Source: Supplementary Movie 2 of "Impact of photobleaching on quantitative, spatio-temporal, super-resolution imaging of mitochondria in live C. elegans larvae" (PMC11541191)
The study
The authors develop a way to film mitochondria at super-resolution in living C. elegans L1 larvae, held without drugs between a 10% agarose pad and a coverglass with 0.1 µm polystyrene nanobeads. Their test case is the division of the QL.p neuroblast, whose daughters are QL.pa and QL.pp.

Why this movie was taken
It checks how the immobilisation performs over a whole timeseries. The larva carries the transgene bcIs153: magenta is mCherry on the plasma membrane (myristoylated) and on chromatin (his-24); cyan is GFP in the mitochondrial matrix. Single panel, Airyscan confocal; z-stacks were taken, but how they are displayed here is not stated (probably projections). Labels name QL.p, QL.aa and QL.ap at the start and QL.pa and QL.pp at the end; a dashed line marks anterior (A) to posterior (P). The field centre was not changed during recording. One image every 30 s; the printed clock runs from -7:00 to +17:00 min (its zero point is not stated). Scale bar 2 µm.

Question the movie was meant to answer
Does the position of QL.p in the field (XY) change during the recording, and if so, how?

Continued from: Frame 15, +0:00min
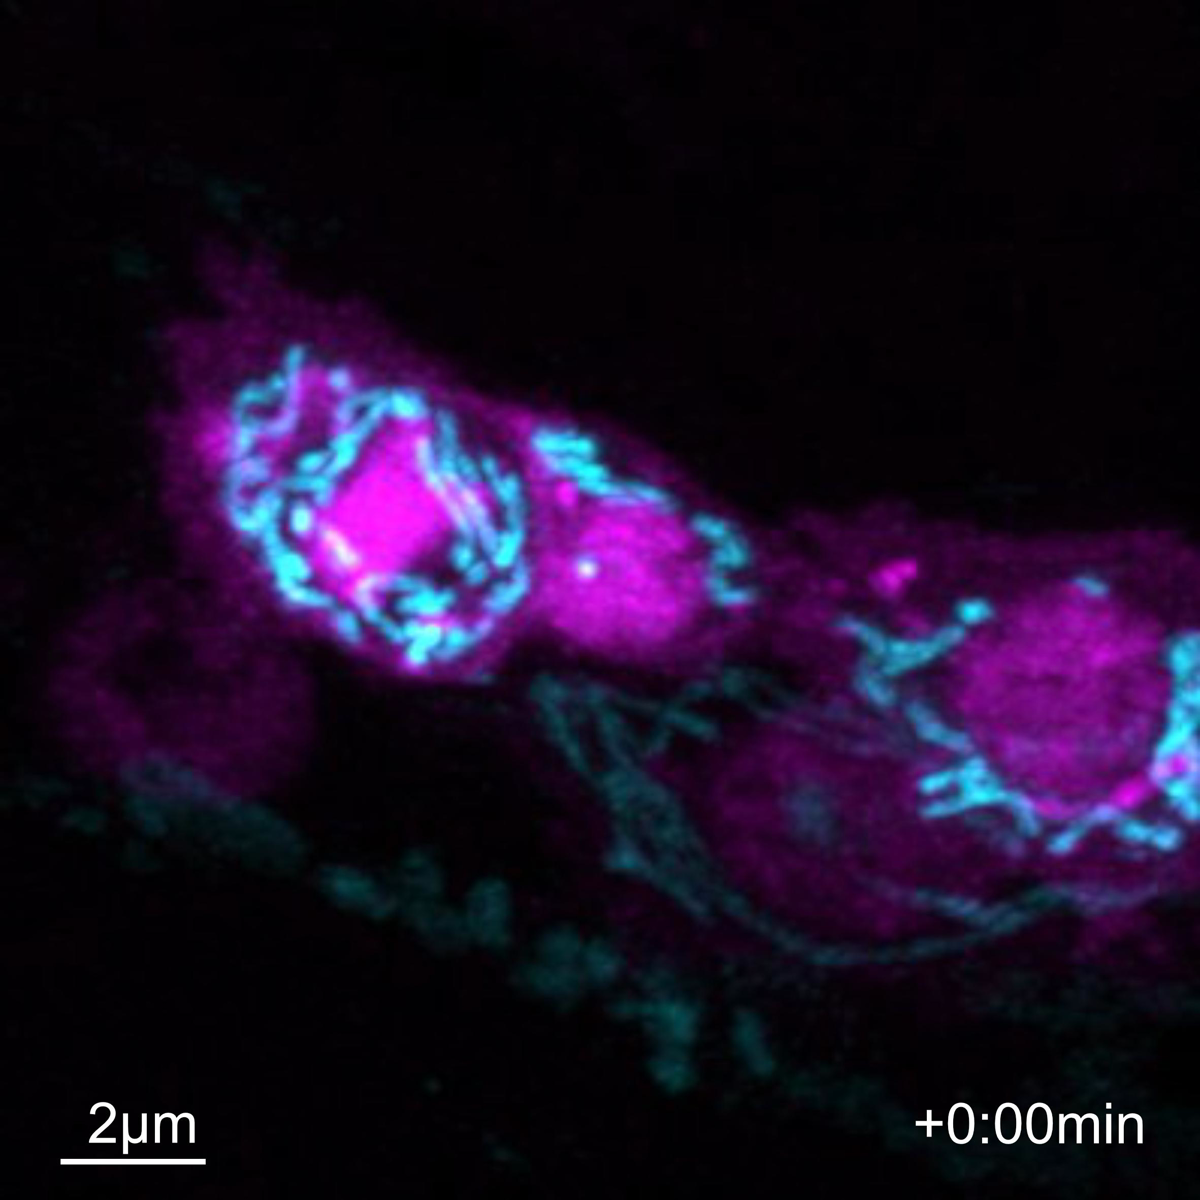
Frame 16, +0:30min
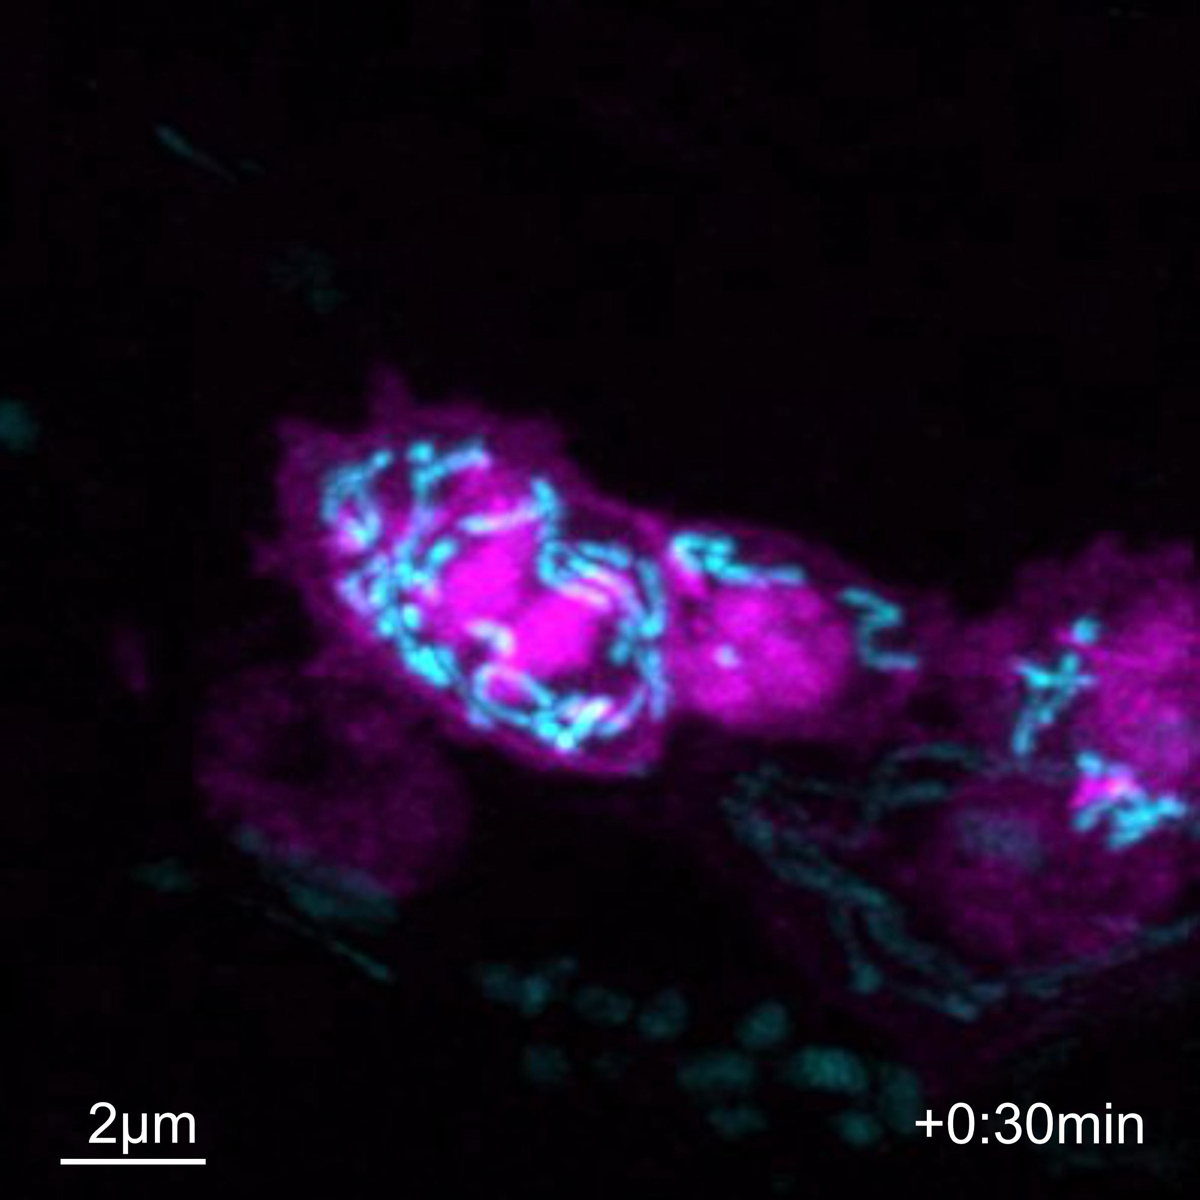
QL.p's anaphase advances: the band that was forked at clock zero has opened into two HIS-24::mCherry masses of similar size, offset along the anterior–posterior axis with centres about 1.2 µm apart. The cleft now runs between both ends of the plates, which still nearly touch at the middle, so the spindle is pulling the sister sets apart after cohesin is lost. A tilted metaphase plate would be unlikely to give two such distinct bodies.

Mitochondria stay mostly around the spindle, but a short hook now curls into the cleft between the chromatin sets and a folded bundle dips toward it from the opposite side. They may be slipping into space the chromatin vacated, although projection could place them there. No clear membrane furrow is visible, so cytokinesis has not evidently begun. The anterior sheet remains, now edged with short spikes.

The larva meanwhile slipped another 2.2 µm or so, mainly posteriorly. QL.aa and the epidermal nuclei moved similarly, so this is body movement; anaphase proceeded despite it.

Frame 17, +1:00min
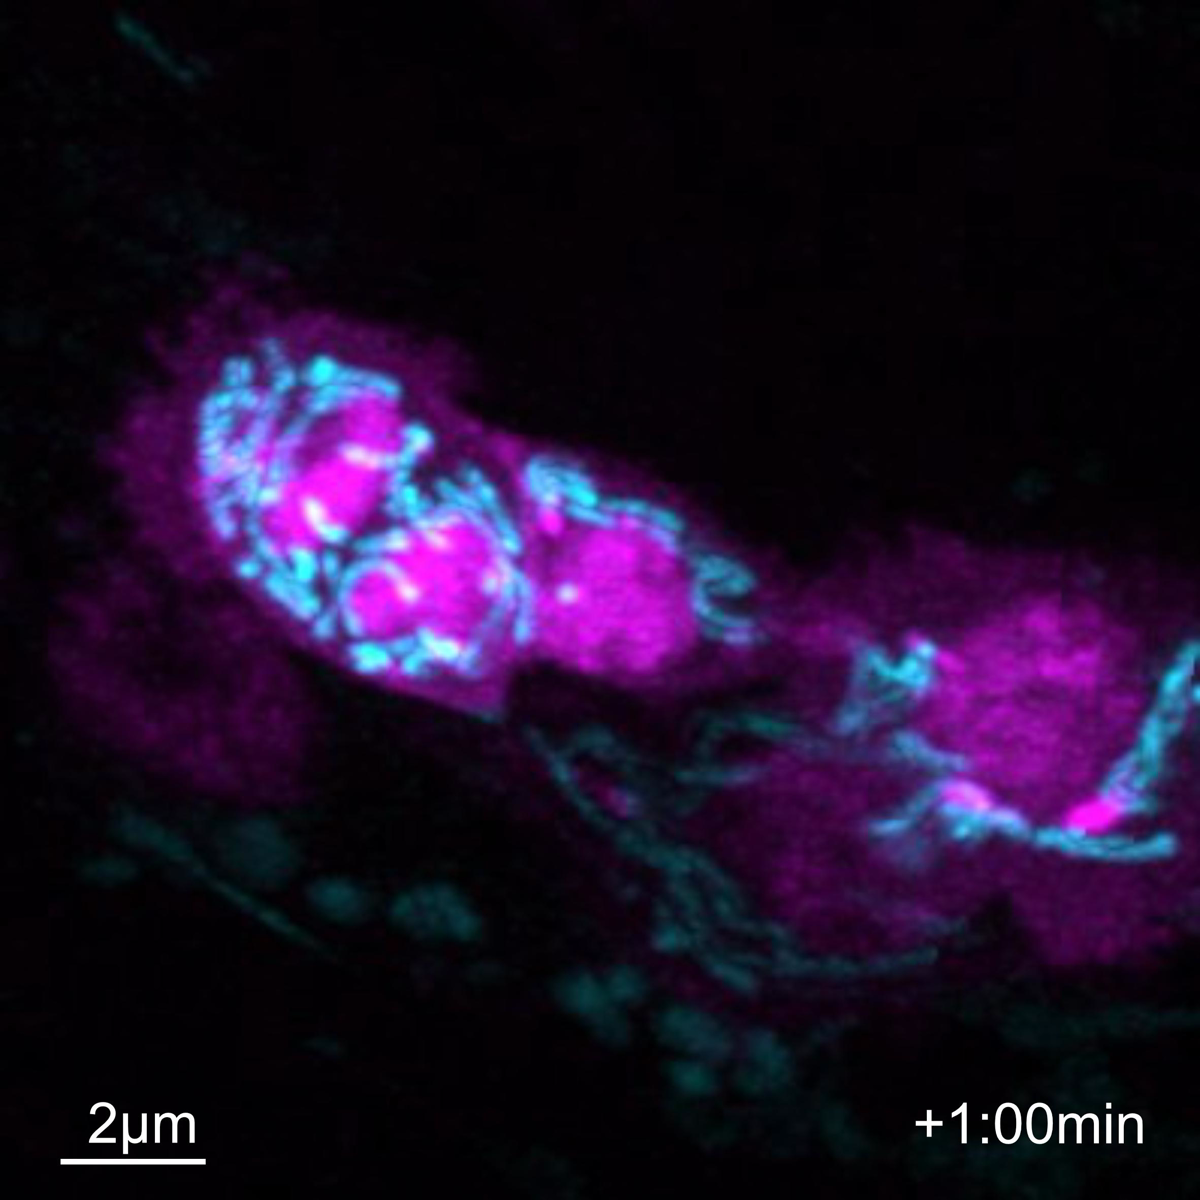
QL.p is progressing through anaphase, its spindle pulling the two HIS-24::mCherry sets from just over 1 µm to about 2 µm apart. This continued separation confirms that the earlier split was not a tilted plate. The posterior set looks broader here, but single optical sections in Supplementary Movie 1, which appear to be this same division at about this moment, show two similar, parallel bands. Their spacing grows from about 1.6 µm in the early sections to 2.6 µm in the last, because the sets diverge in depth or kept separating during the stack; superimposing sections then smears one set. The posterior set lies nearer the cell's end, consistent with the spindle-dependent asymmetry known for Q.p divisions (PMC11125515), which makes QL.pp small.

Matrix-GFP strands appear to surround the posterior set and a thicker bundle lies anterior to the other. In the single sections most mitochondria sit around the cell's periphery, with only a few short pieces between the sets, so projection exaggerates the mixing. No membrane crosses the midzone, so cytokinesis is not evident. The anterior sheet persists, with less distinct spikes.

The larva swung back anteriorly, carrying QL.p about 2 µm. QL.aa, QL.ap and epidermal nuclei moved 2–2.8 µm while the row tilted, again indicating body movement with slight bending. Within that one stack the cells also slid about 2 µm posteriorly, so a jolt can fall inside a single time point.

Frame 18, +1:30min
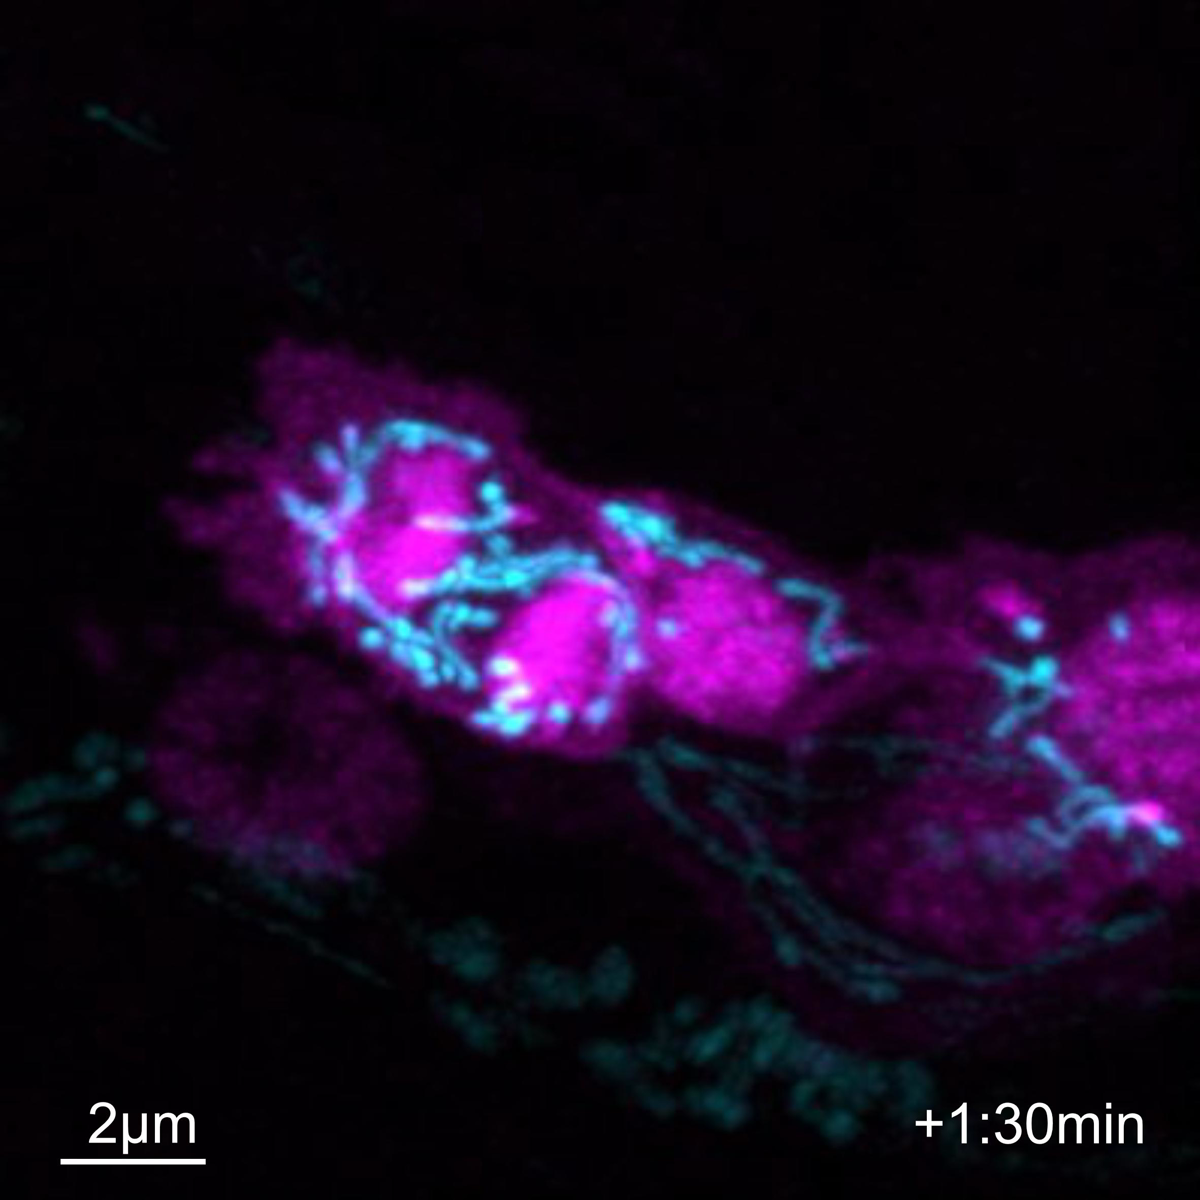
QL.p is still in anaphase, its spindle moving the HIS-24::mCherry sets from about 2 to 2.6 µm apart, at a pace similar to the preceding 30 s. The posterior set looks compact and lies close to the border with QL.aa, while the anterior set remains farther from its end of the cell. This agrees with a posteriorly displaced spindle.

Mitochondria now extend through the widened midzone: a matrix-GFP bundle runs from the anterior chromatin to the posterior set and curves around it. It may follow the interzonal spindle or simply fill vacated space. The ring on the posterior set is gone and the anterior network looks sparser; a depth change could explain both. No membrane clearly divides the cell yet. The anterior sheet again bears finger-like protrusions.

The larva slipped about 1.7 µm posteriorly, carrying QL.p, QL.aa, QL.ap and the epidermal nuclei together.

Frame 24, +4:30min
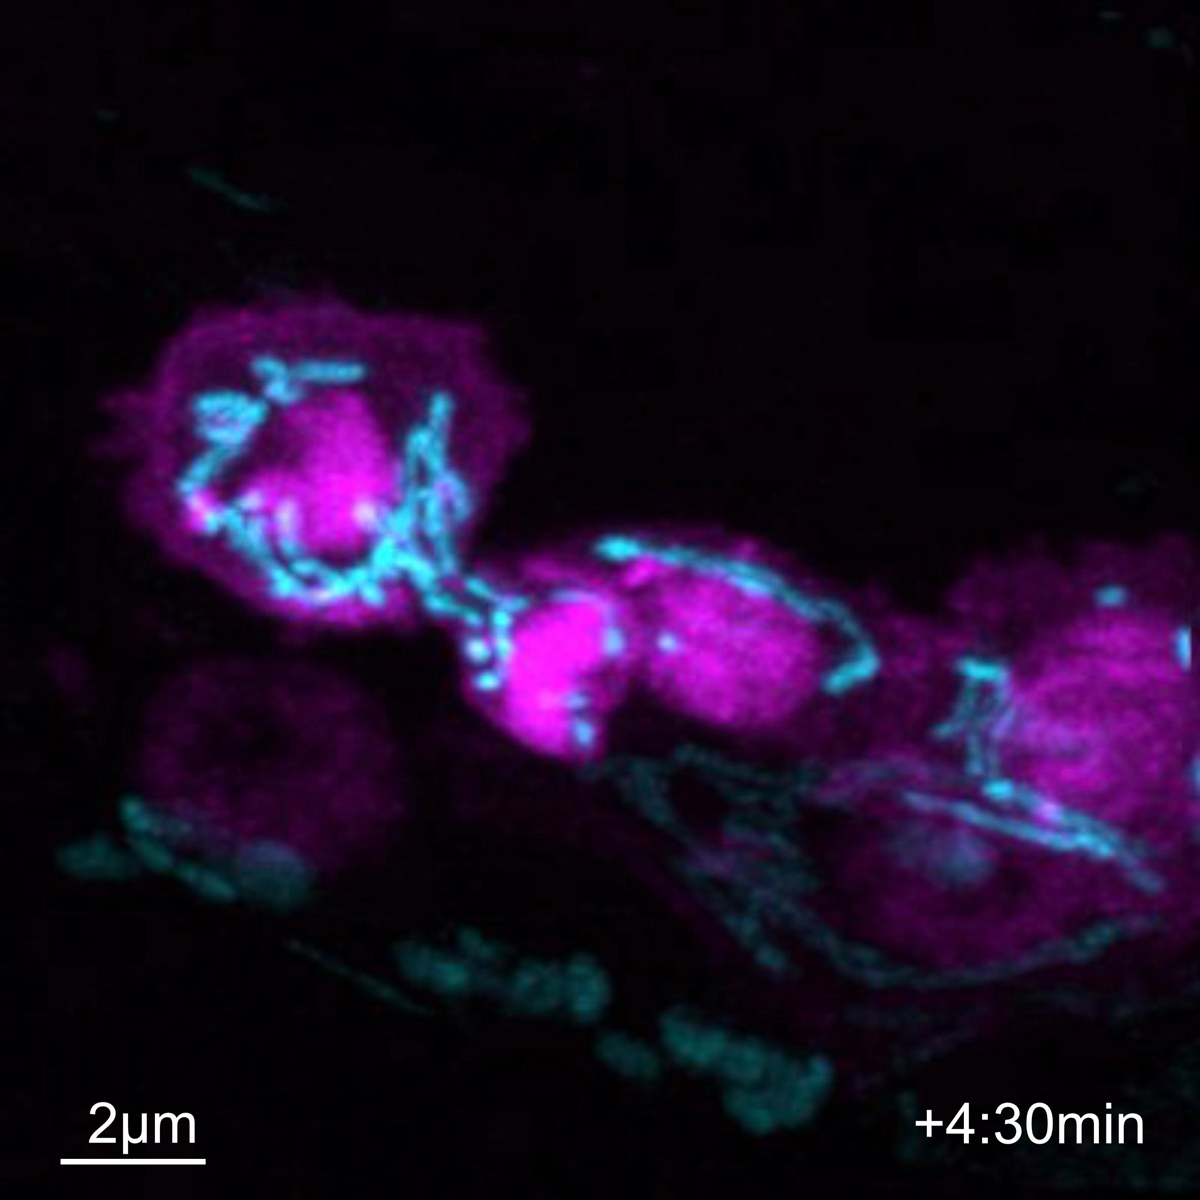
QL.p has passed from anaphase into late cytokinesis, and its daughters now differ plainly in size. The HIS-24::mCherry masses move from about 2.6 to 4 µm apart, mostly by +3:30, and then separate little further. A notch at +2:30 deepens into a neck under 1 µm wide, as expected from a contracting actomyosin ring. Because it forms nearer the posterior chromatin, QL.pp is little wider than its chromatin, while QL.pa is broad. QL.pa's chromatin spreads and softens, probably decondensing, while QL.pp's stays compact.

Midzone mitochondria gather on QL.pa's side. The strand around QL.pp's chromatin disappears, leaving QL.pp a few short pieces, and some matrix-GFP strands still thread the neck, so abscission is probably incomplete. QL.pa's anterior sheet becomes a broad skirt around much of the cell.

Body movement is gentler, with swings up to about 1.3 µm and little net shift in QL.aa or QL.pp. QL.pa's chromatin ends about 1.3 µm farther anterior, so most of its displacement comes from division itself.

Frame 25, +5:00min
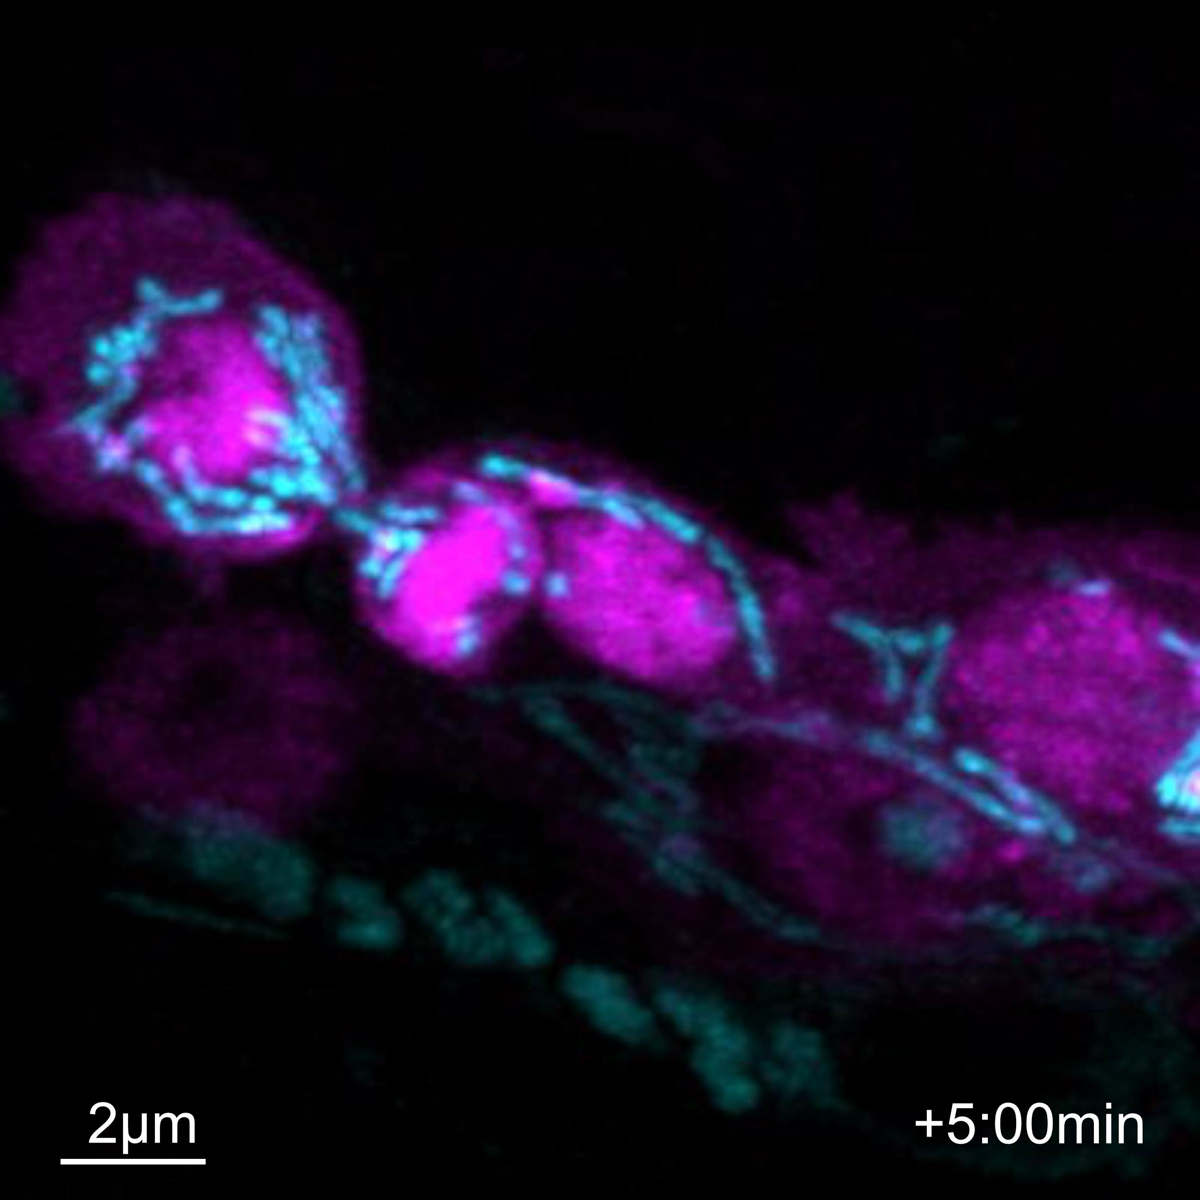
QL.p's cytokinetic ring has closed further, leaving QL.pa and QL.pp joined by little more than a pinch. The two or so matrix-GFP strands that crossed the neck are reduced to one thin strand, so most mitochondria now seem committed to one daughter, though abscission is not evident. QL.pp has rounded up and holds a cluster of short mitochondria beside the neck plus pieces along its posterior side, rather more than the "few short pieces" I noted earlier. QL.pa's mitochondria lie packed in parallel along its neck-facing side. Chromatin spacing stays near 4 µm, so spindle elongation has probably ended.

QL.pa's spiky skirt now looks smoother and extends mainly anteriorly, either through posterior retraction or because tissue rolling changed the view.

The larva slipped anteriorly again: both daughters moved about 1.8 µm and QL.aa about 1.4 µm, while the epidermal nucleus below QL.pa moved only about 0.8 µm and the one below QL.ap about 1.3 µm or more. This suggests body bending or rolling, not cell migration.

